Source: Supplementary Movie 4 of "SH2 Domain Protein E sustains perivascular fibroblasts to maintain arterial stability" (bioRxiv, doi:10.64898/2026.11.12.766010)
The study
The authors study She (SH2 domain protein E), an endothelial adaptor protein implicated in ABL signalling, in zebrafish embryos. They compare she mutants with wild-type siblings to ask what She does in the developing dorsal aorta, the tissue around it and the heart.

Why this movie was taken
It is part of the examination of heart structure and function. Live hearts are filmed at 4 days post-fertilization in high-speed brightfield, with no fluorescent marker. Left panel: wild-type sibling (she+/+). Right panel: homozygous mutant (she-/-). Printed labels mark the atrium, ventricle and bulbus arteriosus (BA, the outflow chamber). In the right panel two places are labelled "Atrium"; the caption lists a ventricle too, so the central label is probably a slip for ventricle. The arrow and its text are the authors' annotation. Images 6.4 ms apart for about 3 s, played at 20 frames per second; in this file each image appears about twice. No scale bar or clock.

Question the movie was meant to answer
How do the chambers and the blood move during each heartbeat, and does this differ between the two genotypes?

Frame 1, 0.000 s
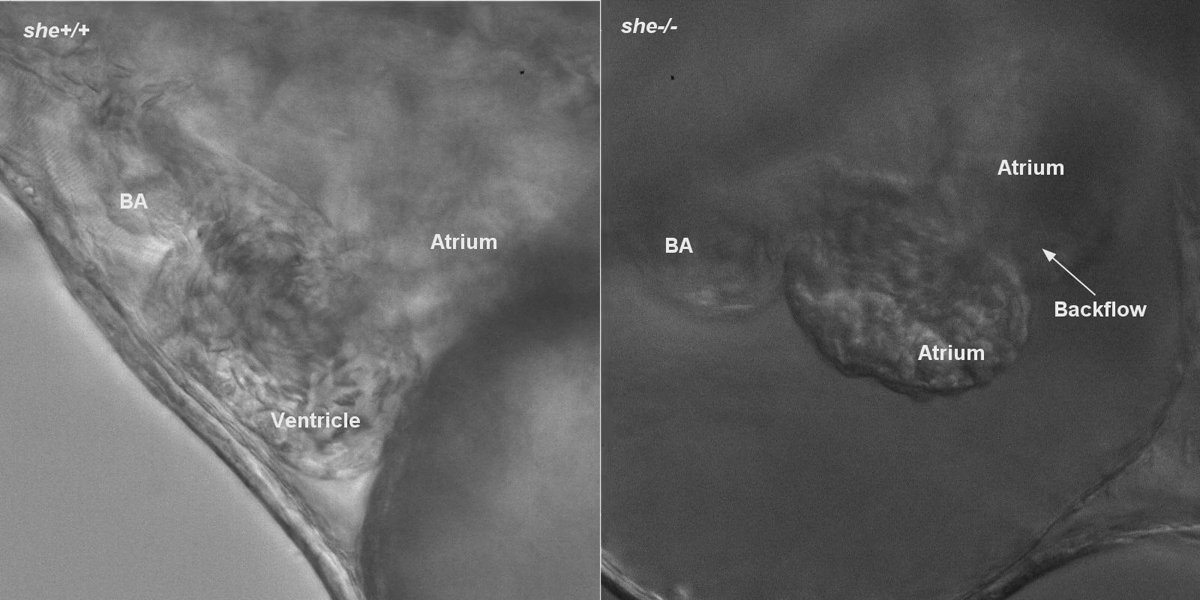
The zebrafish heart at 4 days is a two-chambered pump in series: the thin-walled atrium pushes blood through the atrioventricular canal into the muscular ventricle, which ejects it into the elastic bulbus arteriosus (BA). The electrical wave runs from atrium to ventricle with a delay at the canal, so the chambers contract in turn, while endocardial cushions or young leaflets there normally limit reflux. She is described as an endothelial adaptor, so a heart defect in mutants could begin in the endocardium, or follow from altered vessels and load; this movie can test pumping but not that cause.

In the wild-type sibling, the ventricle is packed with erythrocytes, visible unstained as separate oval bodies, and its apex sits close to the pericardial wall and yolk. It looks filled, probably in diastole, though one frame cannot fix the phase.

In the mutant, the central chamber, most likely the ventricle despite its label, is compact and coarsely textured, and hangs in a wide clear space. That space suggests pericardial oedema, a common sign of poor circulation in fish larvae. Its atrium is barely resolved. The authors mark backflow near the atrioventricular junction, but reversed flow needs motion to show it.

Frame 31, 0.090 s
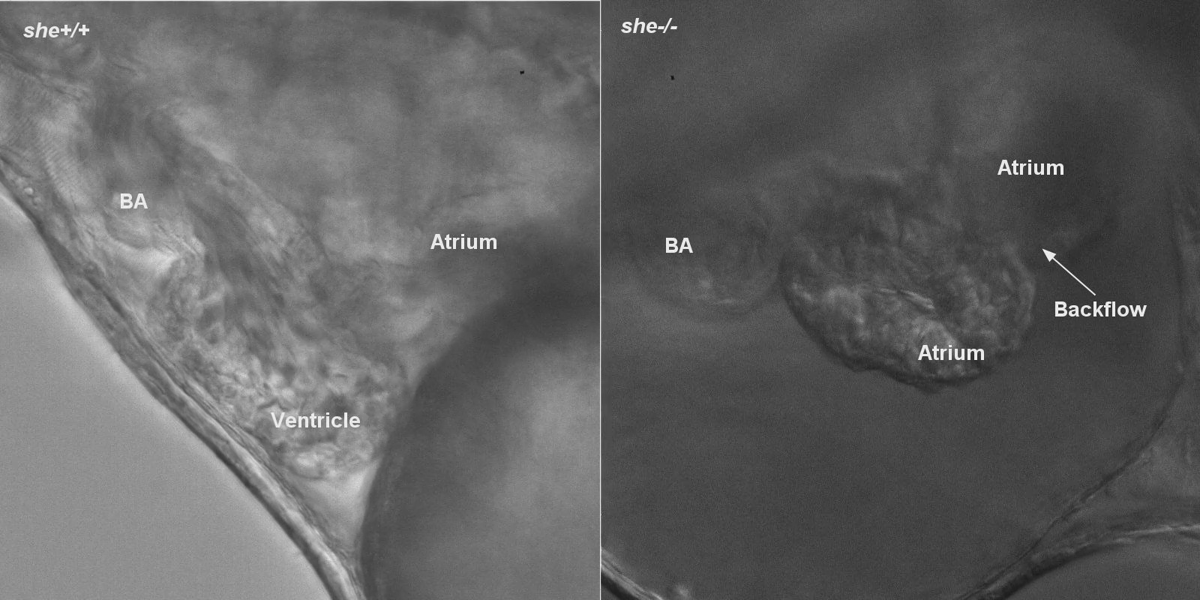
The wild-type ventricle goes from filled to ejecting, which supports the earlier reading of end-diastole. For the first 0.03 s its erythrocytes stay densely packed below the outlet. By 0.045 s they are drawn into streaks converging on the BA, and by 0.090 s the BA is darker with blood while the upper ventricle has thinned to a narrow stream. The abrupt onset fits ventricular pressure rising until it exceeds outflow pressure and the outflow valve opens; the compliant BA then takes up the stroke volume, which in fish smooths flow to the gills. No return stream toward the atrium stands out.

The mutant's central chamber is finishing a contraction, and its blood is moving the wrong way. From 0.000 to about 0.05 s the erythrocytes in its upper half stream from the outflow end toward the atrioventricular junction, while the chamber is at its narrowest and the atrium beside it is dark with blood. Blood driven toward the inlet by a contracted chamber fits regurgitation through an inlet that does not seal, although the junction itself is too blurred to follow single cells across. The stream stalls by about 0.06 s; the chamber then begins to broaden and its lower edge lifts, so relaxation is starting.

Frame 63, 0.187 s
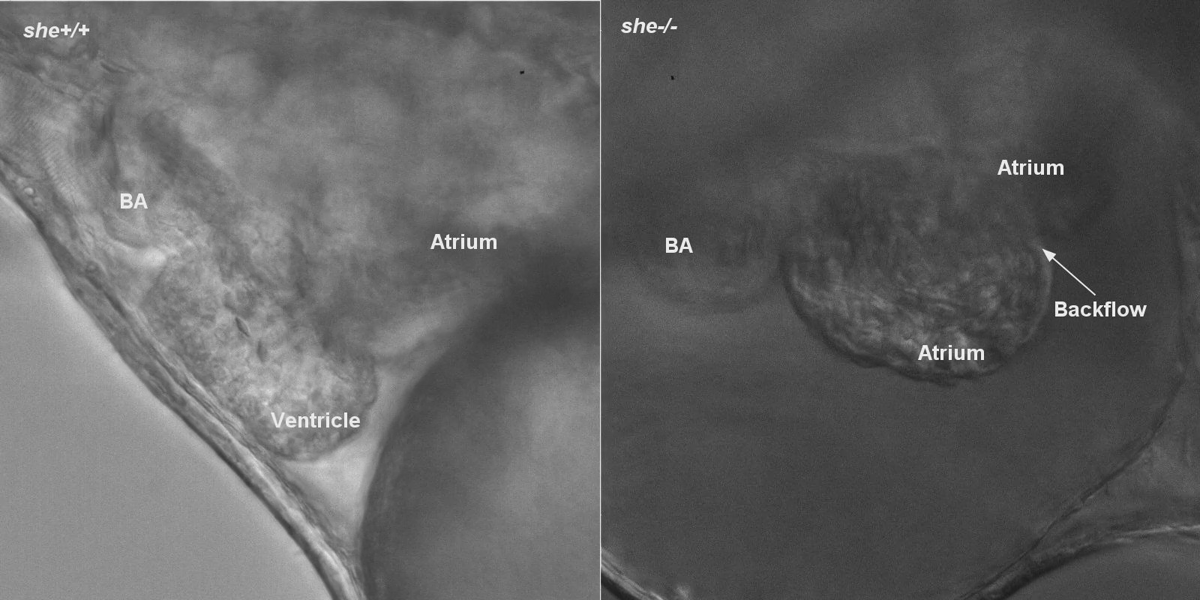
The wild-type ventricle completes its ejection and reaches end-systole. Its myocardium shortens and thickens inward, so the apex draws away from the pericardial wall and yolk while the dense blood column empties toward the BA. Erythrocytes move fastest near 0.11 to 0.13 s and still stream at 0.154 s, when only a few sharply outlined cells remain in a narrow lumen; they slow almost to rest by about 0.19 s, so outflow lasts roughly 0.15 s. The region beside the atrioventricular junction darkens, probably as the relaxing atrium refills from the veins; no cells are seen crossing back from the ventricle.

The mutant ventricle fills. Between about 0.10 and 0.19 s a jet of blood enters from the atrioventricular junction and fans out, sweeping erythrocytes toward the BA and the apex, while the dark atrial area shrinks. The chamber bulges toward the atrium, its roof rises and its wrinkled outline smooths. A fast jet timed with atrial shrinkage points to atrial contraction as its driver, so atrial pumping and atrium-to-ventricle order are preserved. The inlet therefore passes blood forward readily; the fault suggested by the earlier reversed stream lies in holding it there.

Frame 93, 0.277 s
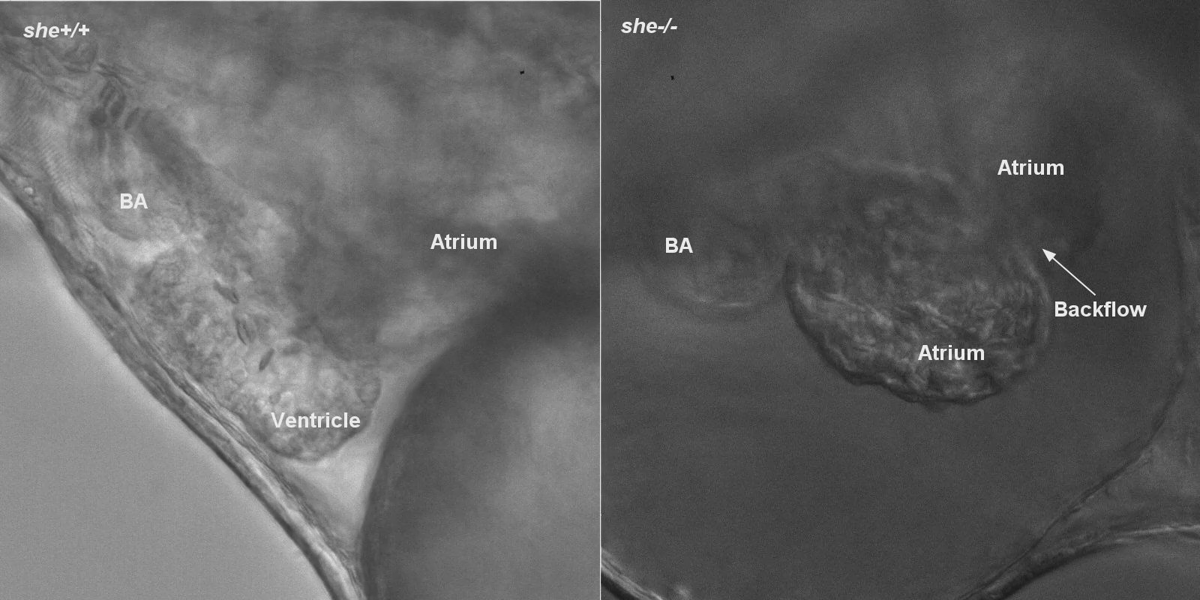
The wild-type ventricle holds at end-systole and starts to relax. Its last few erythrocytes, now crisp oval profiles, barely shift until about 0.25 s, then begin to drift toward the apex. Both valves are probably closed during the hold, although the leaflets are not resolved. The atrium meanwhile keeps filling: its dark blood mass expands up to the atrioventricular junction and stops at a sharp edge, with no cells seen crossing from the ventricle. In the distal BA, smeared blood resolves into separate erythrocytes, which suggests slowing outflow as the elastic wall recoils.

The mutant ventricle passes from filling into contraction and ejects forward. From about 0.22 s the erythrocytes at its outflow end stream into the BA, and the dark patch of blood in its upper part fades as they leave. Its upper wall draws inward, its rim wrinkles again, and the whole chamber drops. The BA's lower rim begins to move outward, so the chamber is taking up a stroke. The atrial area does not darken overall while forward flow begins, so there is no sign yet of blood returning to it.

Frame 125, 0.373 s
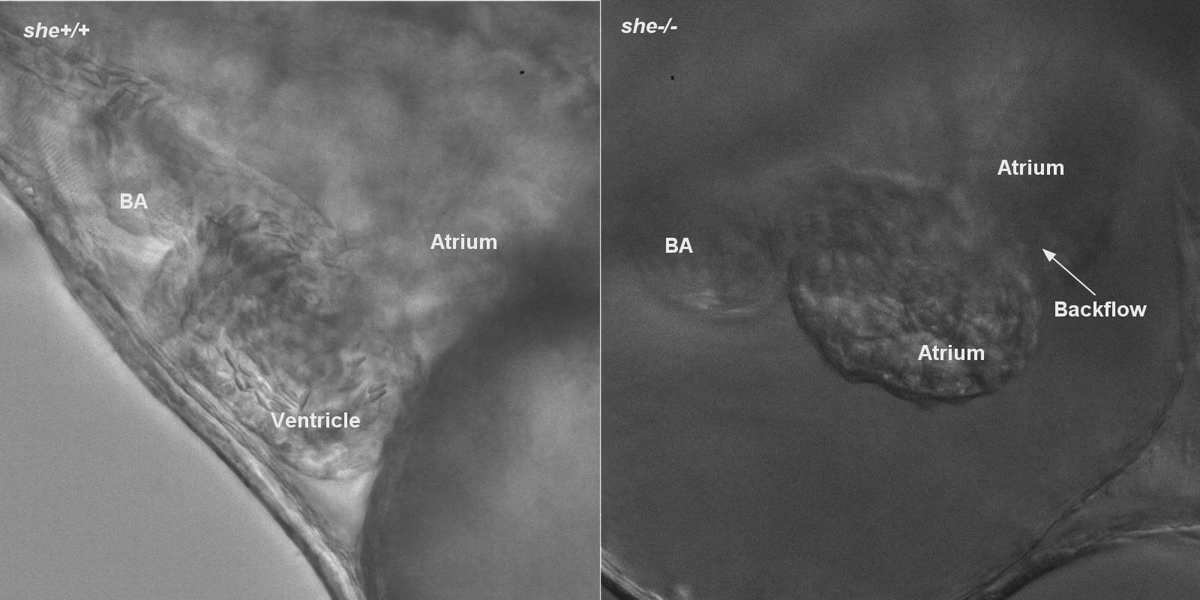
The wild-type ventricle relaxes and refills quickly. Until about 0.310 s its walls ease outward and the few leftover erythrocytes drift toward the apex. Blood massed at the atrioventricular junction then advances, sweeping through the lumen in curved streaks by 0.340 s, and by 0.358 s the chamber is crowded with cells as its apex moves back toward the pericardial wall and yolk. The inlet valve has presumably opened once ventricular pressure fell below atrial pressure. Atrial contraction probably drives much of this, as is usual in fish larvae, but relaxation alone could start it. From 0.358 to 0.373 s the cells sharpen as inflow slows steeply. Blood goes forward only, with no visible return from the BA.

The mutant ventricle keeps contracting, but its flow splits and then turns. Erythrocytes stream into the BA until about 0.35 s and the BA stays distended. From about 0.34 s, cells in the middle of the chamber reverse and head toward the atrioventricular junction, even though the atrial-side wall is still drawing in. The chamber is not expanding to accept them, so they are probably leaving into the atrium through an inlet that fails to seal as ventricular pressure rises. Single cells still cannot be followed through the blurred junction.

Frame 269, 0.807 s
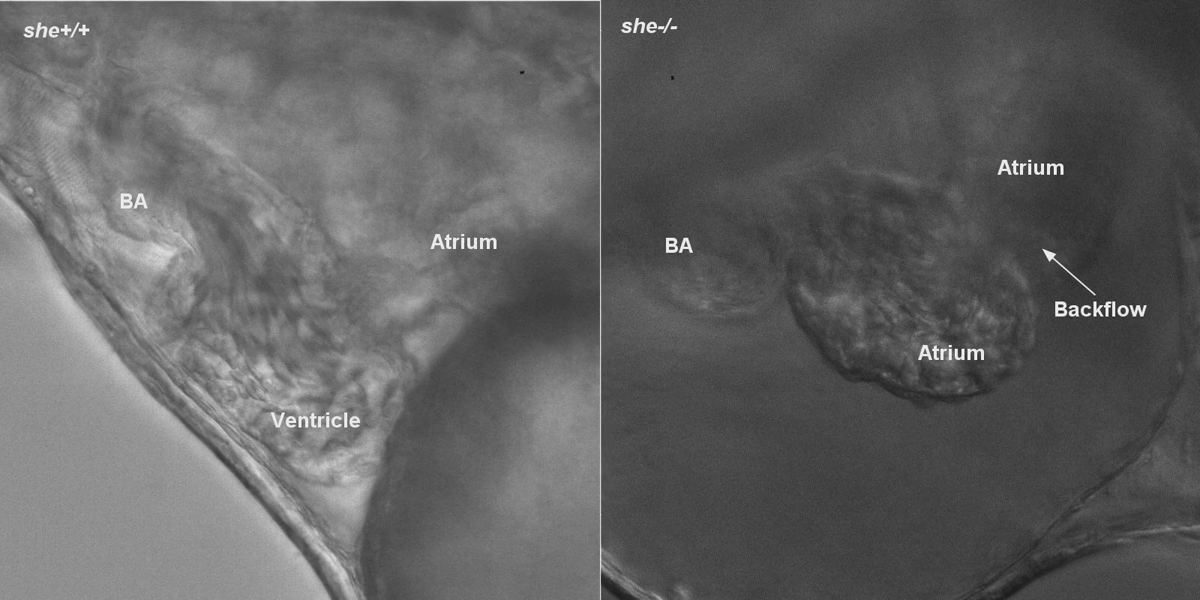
The wild-type heart completes one more contraction, refills and begins another ejection, so its cycle lasts about 0.38 s, roughly 160 beats per minute. Its erythrocytes again stream into the BA at 0.446 s, a few remain in the contracted ventricle at 0.590 s, and blood massed on the atrial side refills the chamber by 0.735 s. By 0.807 s they are drawn into streaks toward the BA. Such repeatable filling and emptying, with no visible reflux, implies competent valves and steady conduction.

The mutant ventricle runs through a full cycle in which blood reverses before the next filling. Until about 0.47 s its erythrocytes stream toward the atrioventricular junction; a dark band of blood appears in the junction and the atrium darkens within the same 0.1 s, which is what regurgitation should produce. A jet then refills the chamber between about 0.52 and 0.60 s, ejection into the BA runs from about 0.64 to 0.77 s, and the mid-chamber stream turns back again from about 0.77 s. Matching phases recur after about 0.42 s, so pacing is close to the sibling's and the main difference is direction of flow late in contraction. The wide pericardial space persists.

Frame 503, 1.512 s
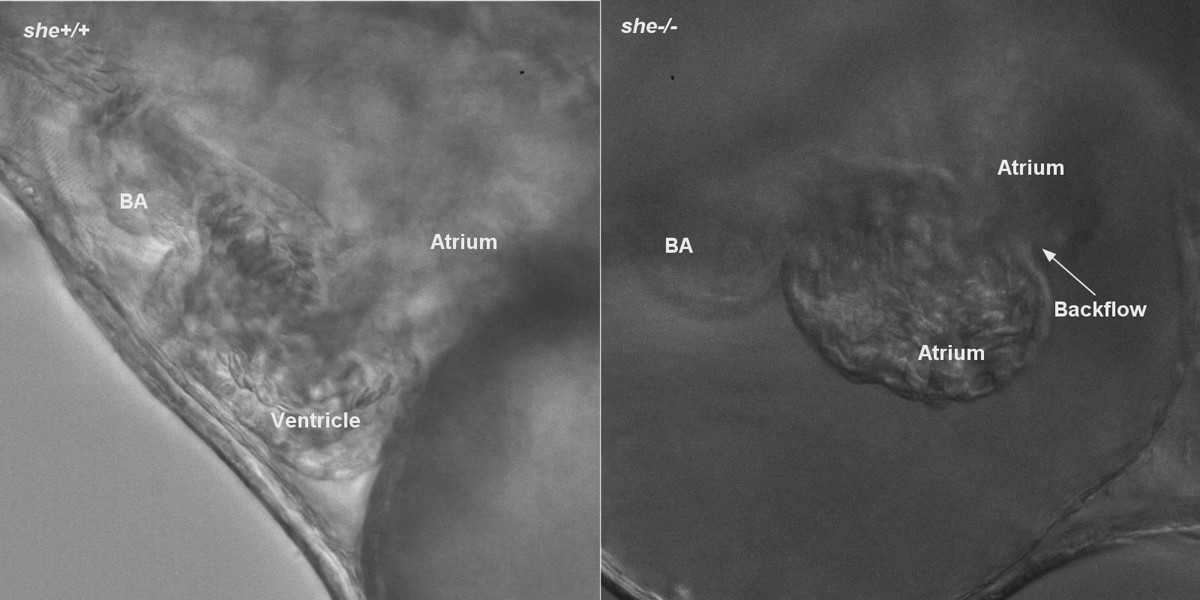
The wild-type heart repeats its cycle with little variation. Its ventricle is packed with erythrocytes at 1.139 s and again, in almost the same arrangement, at 1.512 s, in keeping with a period near 0.38 s. Emptying takes about 0.15 s, followed by a nearly still pause while atrial blood builds up at the junction. That dark mass then shrinks as the ventricle fills, within about 0.05 s after 1.464 s. Such abrupt transfer strengthens the case for atrial contraction as the main driver of filling.

The mutant ventricle repeats its own sequence on a slightly longer cycle of about 0.42 s, near 145 beats per minute. It is broad at both 1.139 and 1.512 s, early in contraction each time, and narrow near 0.88 and 1.30 s. Blood jets in at about 0.94 to 1.02 and 1.36 to 1.44 s, and streams into the BA at about 1.06 to 1.20 s. Between these, erythrocytes run back toward the atrioventricular junction until 0.90 s and again from 1.19 to 1.31 s. A reversal placed in late contraction on every beat points to an inlet that leaks under pressure rather than to a rhythm fault. What keeps it from sealing is not visible.

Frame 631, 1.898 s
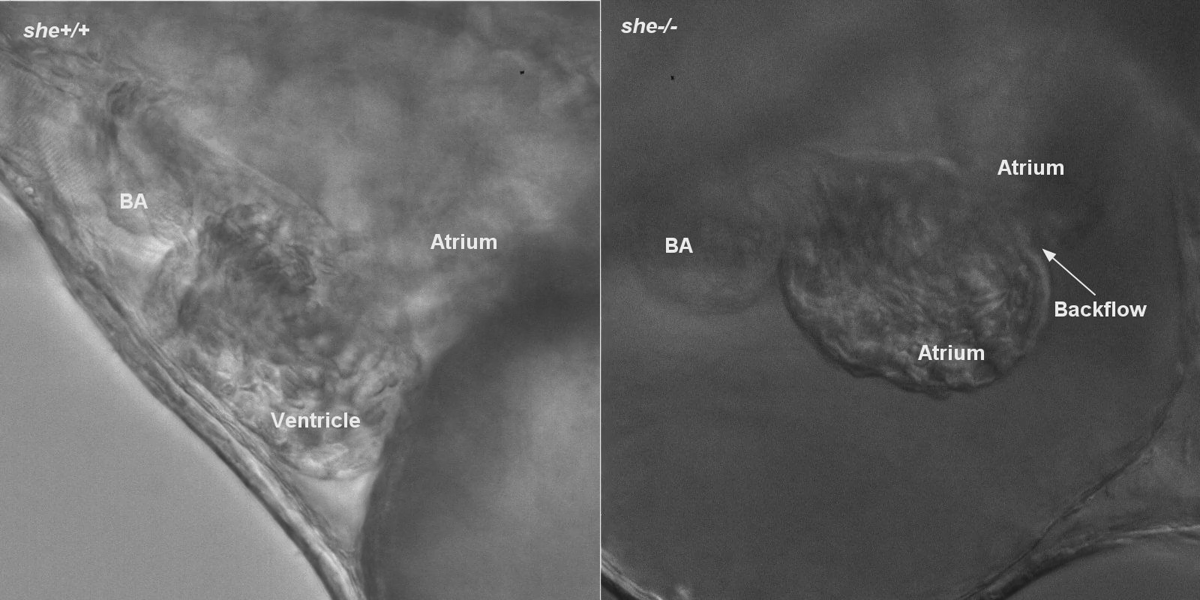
The wild-type ventricle completes another beat of about 0.38 s, passing through ejection, a nearly empty pause and refilling, so its pumping state is unchanged. At 1.575 s, erythrocytes in the core stream toward the BA while small groups along the apical wall hold their places, and these leave only as the chamber tightens. They probably sit in recesses between early trabeculae, which in zebrafish form by about this age. By 1.834 s the few remaining cells have shifted toward the apex beside a swollen atrial blood mass, so relaxation slightly precedes the main atrial filling.

The mutant ventricle ejects, leaks back and refills. Its erythrocytes stream into the BA until about 1.61 s as the BA's lower rim moves out and sharpens. They then run toward the atrioventricular junction until about 1.73 s, while the chamber narrows to its smallest width near 1.71 s. From 1.79 to 1.88 s a jet from the atrium refills it, and at 1.898 s it is broad again, with a fresh dark patch of blood near the outlet. Forward ejection is thus real, but part of the same stroke is spent moving blood back toward the inlet.

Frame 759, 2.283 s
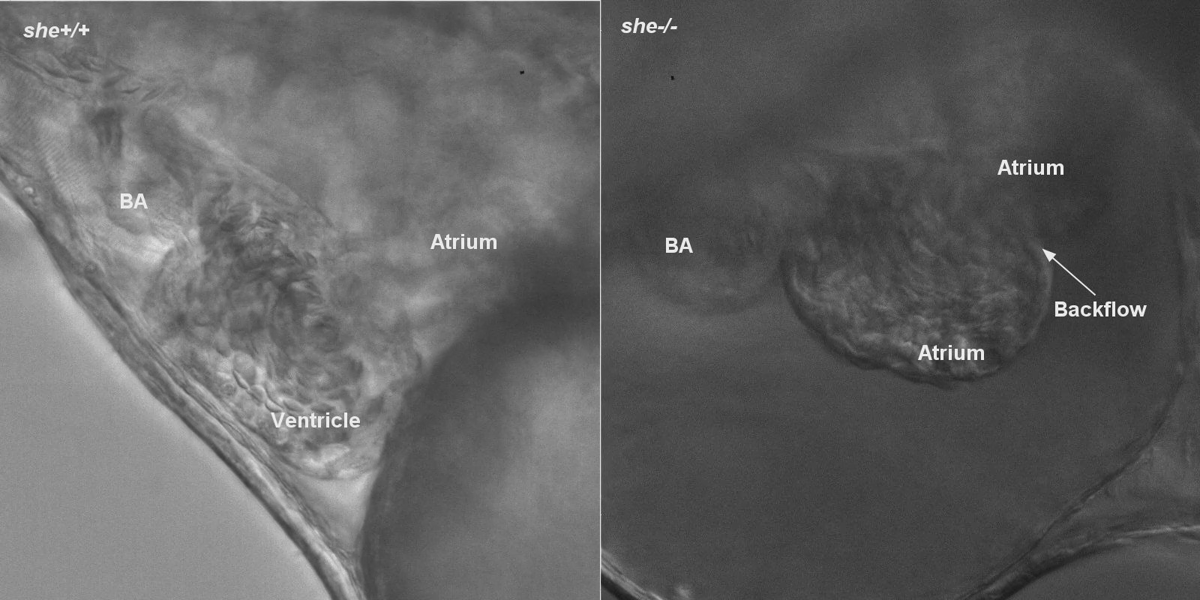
The wild-type heart completes another beat of about 0.38 s with its pumping unchanged. Erythrocytes streak toward the BA at 1.961 s, and by 2.090 s the ventricle has nearly emptied. Its contracted wall now looks thick and cobbled, probably because cardiomyocytes and early trabeculae crowd inward. By 2.220 s the wall has eased outward and leftover cells have shifted toward the apex, while the dark atrial mass still fills the junction. That mass has largely moved into the ventricle by 2.283 s, again placing relaxation before the main filling.

The mutant ventricle also makes one beat, but its width falls by only about a tenth. Erythrocytes enter the BA until about 2.04 s while the BA rim brightens, then stream toward the atrioventricular junction from about 2.02 to 2.16 s, as the atrial-side edge is still pulling away from the marked junction. Near the outflow end, cells travel back roughly 70 to 80% as far as they had gone forward, whereas leftover wild-type cells near the outlet recoil by less than about a tenth. This compares distances, not volumes, but it shows that much of the column is reversed. A new jet fills the chamber from about 2.19 s.

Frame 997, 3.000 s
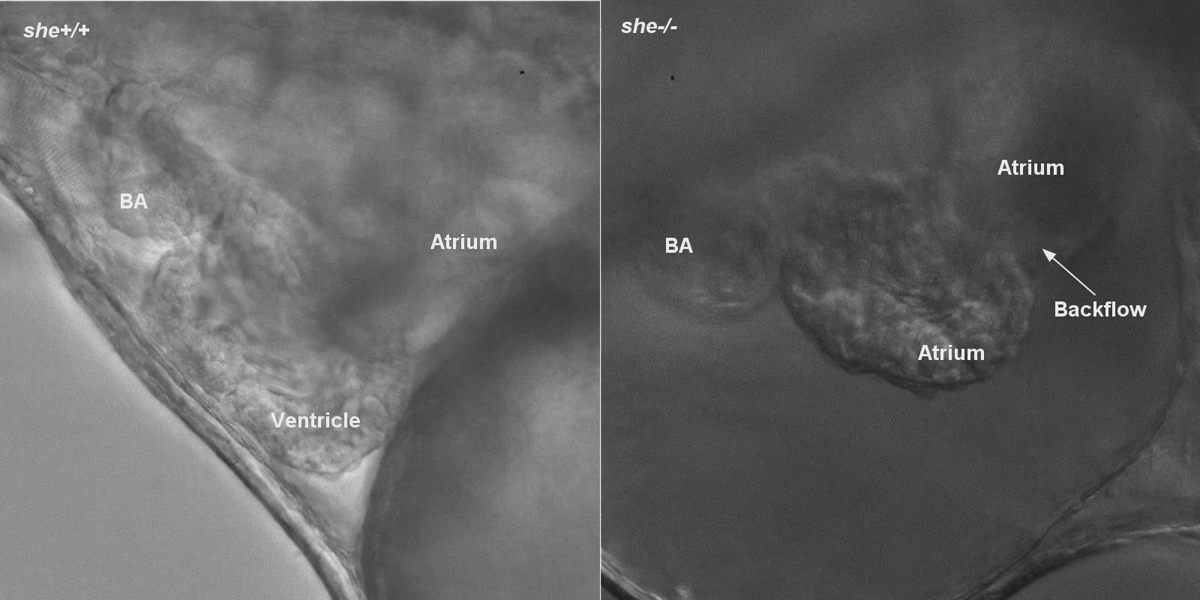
The wild-type heart keeps its cycle of about 0.38 s, again in early refilling at 2.627 and 3.000 s. Erythrocytes crowd its ventricle at 2.675 s, stream toward the BA by 2.720 s and have nearly gone by 2.861 s, as the apex retracts from the yolk. By 2.952 s the wall relaxes and leftover cells spread toward the apex beside a swollen atrium; at 3.000 s they blur into streaks as inflow begins. Forward transfer with no visible reflux persists throughout.

The mutant ventricle makes its last two strokes in the same way. It ejects into the BA at about 2.32 to 2.45 and 2.74 to 2.87 s, and each time its erythrocytes then turn toward the atrioventricular junction, from about 2.45 to 2.57 and from 2.87 s to the end. At 3.000 s the chamber is compact and wrinkled, its blood is still running backward, and its atrium is dark and rounded at the junction. Venous return probably adds to that atrial blood, but its timing with the reversed stream makes regurgitation a likely contributor. The movie therefore shows repeated reversal toward the atrium, small volume change and probable oedema in the mutant; it does not show how loss of She leads to them.

